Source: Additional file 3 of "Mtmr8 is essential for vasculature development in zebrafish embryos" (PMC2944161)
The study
The authors inject zebrafish embryos with a morpholino that knocks down mtmr8, a myotubularin-family phosphatase gene linked to PI3K signalling, and compare them with control-morpholino (Cont-MO) embryos to ask what the gene does in blood vessel development. They use vessel reporter lines, in situ hybridization, drug treatments and mRNA co-injection.

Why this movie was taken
It accompanies two movies of blood circulation in the trunk at 28 and 36 hpf (hours post-fertilization), and was made to examine the cardiac system. Two live embryos at 48 hpf are filmed side by side in one field: Cont-MO on the left, mtmr8 morphant on the right. The image is greyscale transmitted light, judging by the frames; no fluorescent marker is mentioned for this movie. The file has 150 frames of 368 by 368 pixels. Frame interval, total duration and scale are not given, and no clock or scale bar is visible in the two frames checked.

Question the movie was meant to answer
How do the heart contractions of the mtmr8 morphant compare with those of the control embryo at the same stage?

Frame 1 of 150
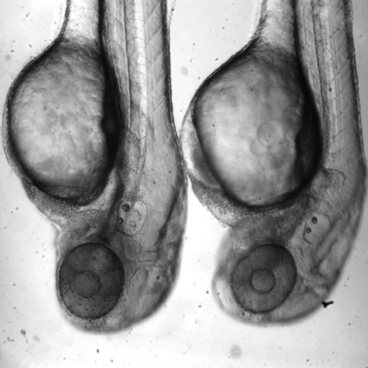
Two 48 hpf embryos lie side by side, control on the left and mtmr8 morphant on the right, with their hearts tucked ventrally between yolk and head. At this stage the zebrafish heart is a looping two-chambered pump. Pacemaker cells at the venous pole normally start each beat, the atrium contracts, and the ventricle follows after a delay at the atrioventricular canal. Blood returns across the yolk surface to the atrium and leaves through the outflow tract toward the pharyngeal arches and aorta. The movie tests whether loss of Mtmr8, a phosphatase linked to PI3K signalling, alters this pumping, which could contribute to a circulation defect alongside any fault in the vessels.

Both embryos have built the basic body plan: pigmented retinas with lenses, otic vesicles holding two otoliths, a notochord and chevron-shaped somites. The morphant's ear looks smaller and less elaborated, which may reflect mild delay or just its tilt. A clear space separates its ventral yolk from the overlying skin and contains a greyer mass, perhaps fluid with pooled blood; the control's covering fits more closely. That would be consistent with poor circulation, but one still frame cannot show rate, rhythm or strength of beating in either heart.

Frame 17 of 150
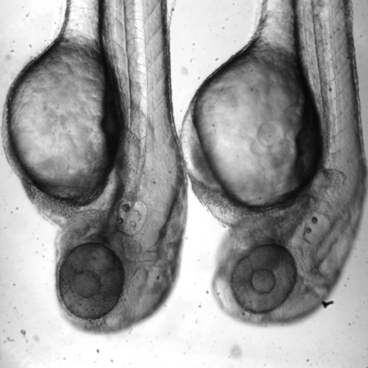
The morphant's heart is beating. Between yolk and eye, its pericardial wall and the granular tissue over it change shape from frame to frame in a strict rhythm, and the grey mass ventral to the yolk reshapes with it. Twelve frames hold about five cycles, or more if filming is too slow to catch every beat, so the rhythm is regular but its rate in beats per second cannot be given without the frame interval. A mass that reshapes with the beat fits an atrium or blood at its inlet rather than a static pool.

The control's heart must also be pumping, because blood cells already stream through its trunk, head and yolk vessels. The notch in its ventral wall between yolk and eye is not a beat. A blurred body lying against the skin there, probably a small organism in the medium, shifts toward the eye and leaves by about frame 16, and the wall's normal contour remains.

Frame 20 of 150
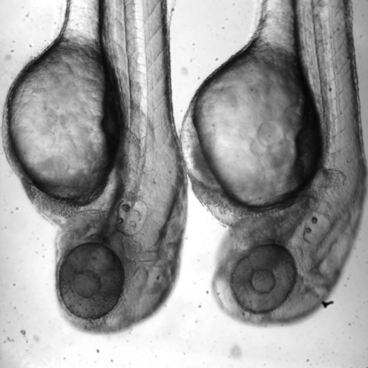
The morphant's heart goes through about one beat over these few frames, although no smooth stroke can be followed. Its pericardial wall and the overlying granular tissue differ from frame to frame, and the grey mass beside the yolk is smoother at first and more speckled at its tailward end by frame 20, as blood cells shift at the inlet of the heart. Each frame step covers a large part of a cycle, so successive frames show scattered phases rather than gradual filling or emptying. Two brief whole-field brightness steps, from the lamp, blur the comparison slightly.

The control's ventral wall, eye and otoliths hold their places, but that does not mean its heart is quieter. Its chambers lie behind other tissue, whereas the morphant's venous end is exposed in the wide ventral space. Neither trunk twitches, so muscle activity is not confusing the view.

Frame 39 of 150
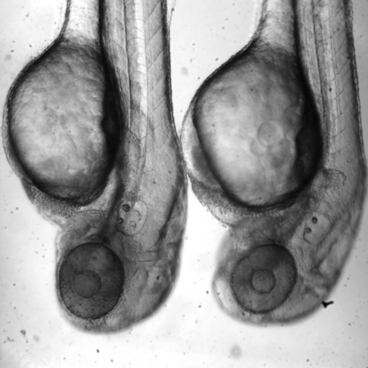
Both hearts drive blood, but the two embryos send it to different vessels. In the control, blood cells stream along the axial trunk vessels, up and down a ladder of intersegmental vessels to the dorsal side, through head vessels and across the yolk back to the heart. In the morphant, cells move in the axial vessels, beside the ear, around the eye and across the yolk, but no intersegmental vessel carries visible cells. With working axial flow in the same view, weak pumping alone explains this less well than intersegmental vessels that are missing, closed or unperfused.

The morphant's pericardial wall and granular tissue repeat their movement every five frames, which fits two beats in that time, or three or more if filming is too slow. The rhythm is even, with no pause. The control's chambers stay hidden, and movement near its heart has no single rhythm to count. The small organism passes its eye near the end, adding motion that is not cardiac.

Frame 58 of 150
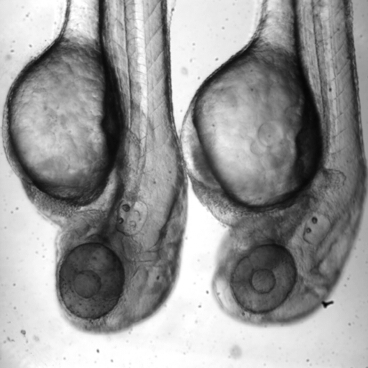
The morphant's heart keeps an even beat. Its pericardial wall still returns to the same form every five frames, and the grey mass between yolk and ventral skin changes edge and shading along with moving blood-cell speckle. The skin around it hardly shifts, so an atrium or inflow tract working inside a fluid-filled space explains the change better than a passive pool. The cycle rocks the whole embryo by a trace, down to the trunk, showing that the contractions carry mechanical force.

The control still carries blood cells through its intersegmental, axial and head vessels, and over the yolk. Its own heart rate cannot be read. The drifting organism passes from the ventral wall beside the eye into the corner between yolk and head and then over the yolk, and a slight whole-embryo jolt coincides with its contact. Changes beside the control's heart here are therefore poor evidence of a beat. The morphant's wide ventral space neither swells nor drains, so it was present before filming.

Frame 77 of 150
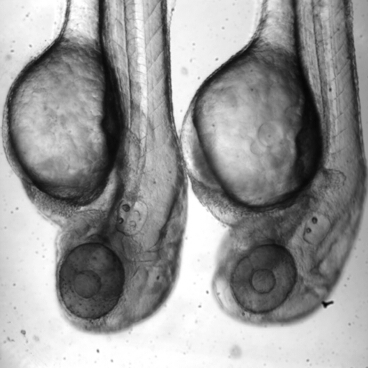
The morphant's heart beats on, at a slightly different pace. Its rhythm shifts from about 0.40 to 0.39 cycles per frame as sampled, a mild slowing if every beat is being caught. The granular tissue over the front of the yolk moves strongly with each cycle. This is probably hatching gland, whose cells store the enzyme that softens the chorion and form a band across the yolk surface under the face (PMC3098263). Lying over the pericardium, it is pushed by the heart beneath. Blood cells keep shifting in the grey mass, so blood is not simply pooled there.

In the control, the darkening on the yolk face is not venous flow. The small organism crosses the yolk and then the trunk, changing shape as it goes. Genuine blood-cell movement continues in the control's axial vessels, so its heart is working even though its rate cannot be counted. The morphant's ventral space keeps its width.

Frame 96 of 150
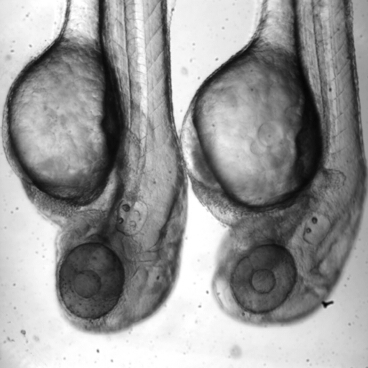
The morphant's heart continues its even rhythm, now close to three beats every eight frames if none are missed. The grey mass between yolk and ventral skin alters its free edge and density with the beat, and blood cells appear as speckle at its tailward end, while the skin and yolk margin barely move. A thin atrium stretched over the yolk, or blood gathering at its inlet, would look like this. The darker, rounder form at the end is one sampled phase and not progressive filling, because several beats separate the samples.

In the control, fine mottling along the ventral and headward yolk flickers without a direction, as blood cells would when draining toward the heart. A larger dark patch over its mid-yolk and then its trunk is the passing organism. Cells still move in its trunk and head vessels, whereas the morphant's intersegmental positions remain empty of moving cells. The control's beat cannot be timed.

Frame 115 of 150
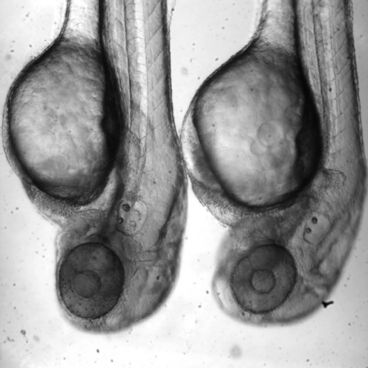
The morphant's heart holds a steady rhythm, with nearly the same cycle as in the last stretch. The grey mass looks compact, then longer along the yolk, then compact again in the sampled views because these catch different phases of many beats, and the granular tissue over the pericardium repeats its form every eight frames. A regular cycle that continues this long shows contraction. It does not give stroke volume, because the chamber outline is blurred by yolk and skin.

The control's yolk and head vessels still show moving blood cells, so its heart is pumping behind the tissue that hides it. The organism works around the corner between its yolk and eye, emerges into the medium beside the ventral wall, and ends over the yolk. Dark changes there are not heartbeats. The morphant's ventral space keeps its width, so fluid is neither building up nor draining on this timescale.

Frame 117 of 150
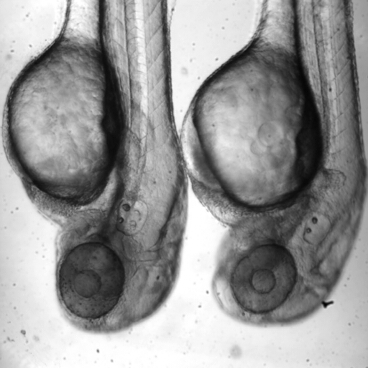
The morphant's heart moves through part of a beat. Faint speckle, probably blood cells, lies at the tailward end of the grey mass and disperses over two frame steps, leaving a smoother, more even mass. Cells drawn into the atrium would do this, as would a thin wall changing shape. Because the pericardial wall has been cycling regularly until now, the change reads as one sampled part of that rhythm. Each frame step covers a large fraction of a cycle, so filling cannot be told from emptying.

The control embryo begins to shift slightly toward its tail, with eye, ear and trunk moving together. This is a displacement of the body, not a pulse from the heart. It starts as the organism settles over the yolk, which may be what nudges the embryo. The control's chambers remain hidden, so its rate still cannot be set beside the morphant's.

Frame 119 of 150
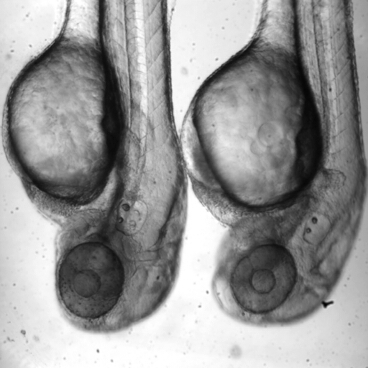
The morphant's heart continues its cycle, which two frame steps sample only coarsely. The granular tissue over its pericardium changes form between the first and last frame, while the grey mass becomes more diffuse along the yolk. The speckle that dispersed by frame 117 is faintly present again in the space at the tailward end. Cells moving to and fro at the inlet of a beating atrium would behave this way, and one-way drift would not.

In the control, the eye sits slightly further ventrally and tailward, but the ear and trunk shift too. The eye's shift is less than a hundredth of its own width. The embryo is tilting as a body, probably disturbed by the organism now stretched over its yolk, and the eye's larger share suggests a slight turn of the head. A pulse from the hidden heart is not needed to explain it. The control's heart rate remains unreadable.

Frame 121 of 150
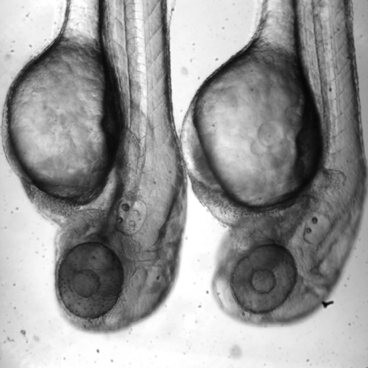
The morphant's heart beats, and the grey mass shows it. The mass is diffuse and stretched along the yolk at first, then darker and more compact two frames later, while the pericardial wall and its granular covering pass from one extreme of their cycle to the other. An atrium drawing in and concentrating its blood cells would do this, as would cells packing into it during filling. The phase stays open because each frame step is about two fifths of a cycle or more.

The control shifts further ventrally as a body, eye most, with ear and trunk following. The organism still lies over its yolk, so the eye's movement is no sign of a heartbeat. The morphant's clearer view comes from its wide ventral space and says nothing about which heart contracts more strongly.

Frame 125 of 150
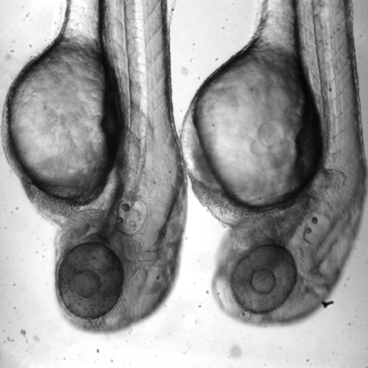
The morphant's heart completes about one and a half beats here, or more if beats are being missed. Its pericardial wall and granular covering reach the same extreme form at frames 121 and 124, and between them pass through the opposite one. The grey mass becomes denser or paler and its edge softens or sharpens along with this, ending somewhat darker. The compaction at frame 121 was therefore one phase of a repeating stroke.

The control's eye sits slightly further dorsally at the end, and its ear and trunk drift back in the same direction. The whole embryo is returning from its earlier ventral shift, so a local push from its heart is not shown. Its paddle-shaped pectoral fin bud does not beat, and neither trunk twitches. The control's own rhythm remains hidden.

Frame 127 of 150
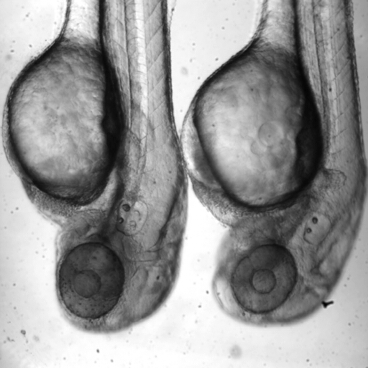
The control embryo, not just its eye, moves back dorsally. Eye, ear and trunk shift together by less than a hundredth of the eye's width, undoing most of the ventral displacement of the last few frames. Movement of the whole body, slow against the frame rate and coinciding with the organism over the yolk, fits a passive nudge. A ventricular stroke would push mainly the neighbouring head tissue and return at once, so I would not count this as a pulse. The morphant, whose pericardial skin touches the control's back, is carried a trace in the same direction.

The morphant's pericardial wall keeps changing with its beat, even though the grey mass looks much alike at the ends of this short interval. Similar outlines two frames apart do not mean a pause, since most of a cycle lies between them. The hearts' rates still cannot be compared.

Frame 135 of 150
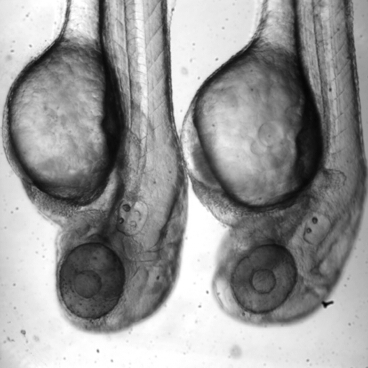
The morphant's heart goes through about three beats in this interval, or more if some are missed. The granular tissue over its pericardium returns to one extreme of its cycle at frames 129 and 132, in step with the earlier rhythm. The grey mass is smooth and drawn out along the yolk in some frames, darker and compact in others, and blood-cell speckle comes and goes in the paler space at its tailward end. Blood gathering at an atrial inlet and entering it, beat after beat, would do this. The apparent slow change from long to compact comes from sampling different beats at different phases.

The control drifts slightly further dorsally with its eye, ear and trunk together, and the organism creeps tailward over its yolk. Its heart chambers remain hidden, so no beat can be timed for comparison.

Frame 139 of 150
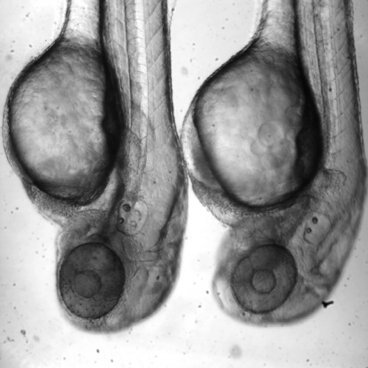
The morphant's heart keeps beating, with about one and a half cycles in these frames if none are missed. The grey mass starts broad and blunt at its tailward end, and is slimmer and more drawn out along the yolk at the last frame, with more pale space on its skin side. This is one sampled phase of the continuing cycle, roughly opposite to the compact form at frame 135. An atrium changing volume against the yolk would do this, as would blood moving at its inlet under the same pump. Neither stroke volume nor force can be read.

The control holds nearly still. The elongated dark body over its yolk continues to creep tailward and is not a vessel or part of the heart. With the control's chambers hidden, its rate remains unknown.

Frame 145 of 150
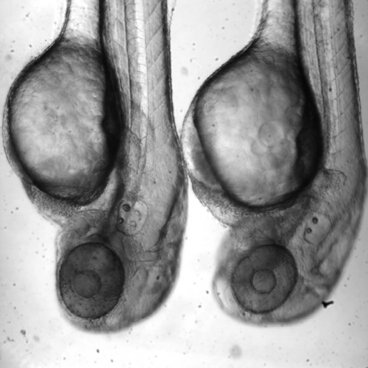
The morphant's heart completes about two beats within this stretch, or more if filming misses some. Its pericardial wall and granular covering reach the same extreme form at frames 140 and 145. The grey mass starts fairly slim, looks paler and more drawn out about midway with speckle beside it, and is denser and fuller at the end. A return of both the wall and the blood within five frames rules out one-way drift, and passive sloshing would itself need a beating heart to drive it.

The control's ear, fin bud and ventral wall stay close to their places, while the organism lies over its yolk. Its heart provides no beat that can be read through the overlying tissue, so whether the morphant's contracts more weakly or slowly remains open.

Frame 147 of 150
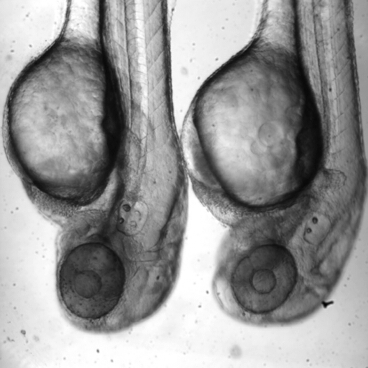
The morphant's heart moves to another phase of its beat. The grey mass is fairly full and blunt at first, then slimmer and drawn out along the yolk, and the granular tissue over the pericardium leaves the extreme form it held at frame 145. An atrium, or blood at its inlet, changing with each beat explains both. Two frame steps span most of a cycle or more, so the elongation cannot be assigned to filling or emptying.

The control's eye ends slightly further dorsally, but its ear and trunk shift the same way. This is movement of the embryo as a whole, perhaps caused by the organism over its yolk, so it says nothing about the hidden heart. The two rates still cannot be compared.

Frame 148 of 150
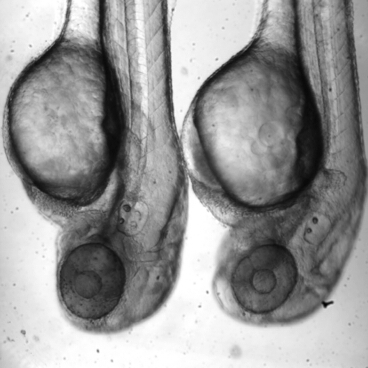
The morphant's heart passes from one extreme of its cycle to the other in this single frame step. Its pericardial wall and the granular tissue over it change abruptly, and the grey mass looks broader than at frame 147. A change this complete between neighbouring frames shows why no smooth stroke can be followed: filming catches each beat at only two or three points, or skips beats altogether.

The control shifts dorsally and toward its snout, eye most but with ear and trunk in the same direction. The whole embryo moves, so the eye is not being rocked alone by the ventricle behind it. The tissue between its yolk and eye shows no readable filling or emptying. The control's heart rate therefore remains unknown.

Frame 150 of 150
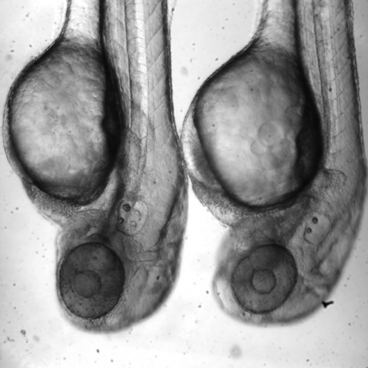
The morphant's heart is still beating as the movie ends. Its pericardial wall leaves the extreme form of frame 148, and the grey mass, broad in the first two frames, draws away from its tailward end and darkens, with streaks of pale, speckled blood beside it. An atrium contracting or blood entering it would do this. The cycle has run without a visible pause since the first frames, so arrest is excluded, though the strength of each stroke is not measurable.

In the control, eye, ear and trunk all move back tailward, and the head also shifts ventrally. The clearer grey patch on the yolk may simply follow that shift, and the eye is not rocking by itself. Its heart is known to work from blood seen moving in its vessels earlier, but the two hearts cannot be ranked for rate or force.

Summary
At 48 hpf the zebrafish heart is a looping two-chambered pump. Normally the atrium fills from veins crossing the yolk, contracts, and the ventricle follows, sending blood toward the arches and aorta.

The morphant's heart beats throughout. Its pericardial wall and the overlying granular tissue, probably hatching gland, cycle evenly, about two beats every five frames early and three every eight frames later, if no beats are missed. The grey mass between yolk and ventral skin reshapes with moving blood cells and is probably the atrium or blood at its inlet. The wide ventral space neither grows nor drains.

The control's chambers stay hidden, but its heart clearly pumps: blood cells move through axial, intersegmental, head and yolk vessels. The notch lost from its ventral wall by frame 17 was a small body, probably an organism in the medium, which later passes over eye, yolk and trunk. The eye shifts after frame 115 are movement of the whole embryo, probably nudged by it.

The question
The movie partly answers it. The morphant's heart contracts regularly, without a visible pause, and moves blood through the axial trunk vessels, the head and the yolk. Cardiac arrest therefore cannot explain its circulation defect at this stage.

Whether it beats more slowly or weakly than the control's is not settled. No single rhythm could be extracted beside the control's heart. The control rocks faintly at about the morphant's frequency, but the embryos touch, so this may be passed on. The frame interval is unknown and each beat is sampled only two or three times, or less, so beats per second cannot be given. The small fall in the morphant's sampled rhythm is a slowing only if no beats are skipped. Force was not measurable in either embryo.

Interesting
The clearest difference is vascular. The control's intersegmental vessels form a ladder of moving blood cells, while the morphant shows none there despite flow in its axial vessels. In the companion movie at 36 hpf, the morphant trunk shows no streaming where the control's does. Axial flow with unperfused branches suggests that these vessels are absent, closed or not connected. I am fairly sure of the missing flow in this view, but not of its cause. A vessel reporter with red-cell labelling would separate a missing vessel from an empty one, and mtmr8 mRNA co-injection would test specificity.

The morphant's wide ventral space could be mild pericardial or yolk oedema. Its ear also looks smaller, with fewer internal projections than the control's, which could mean delay, an ear effect or tilt. An earlier study by morpholino reported delayed development in mildly affected mtmr8 morphants (PMC2656612), so stage-matched controls matter. Fast ventral imaging with a myocardial reporter would give rate and stroke in both embryos.

Several rounded bodies persist over the morphant's yolk and are not evident in the control's. They could be lipid droplets or separated yolk globules. They are clearly present, but their link to mtmr8 is a guess. Lipid dyes and blinded counts, including a second morpholino or a mutant, could test it.

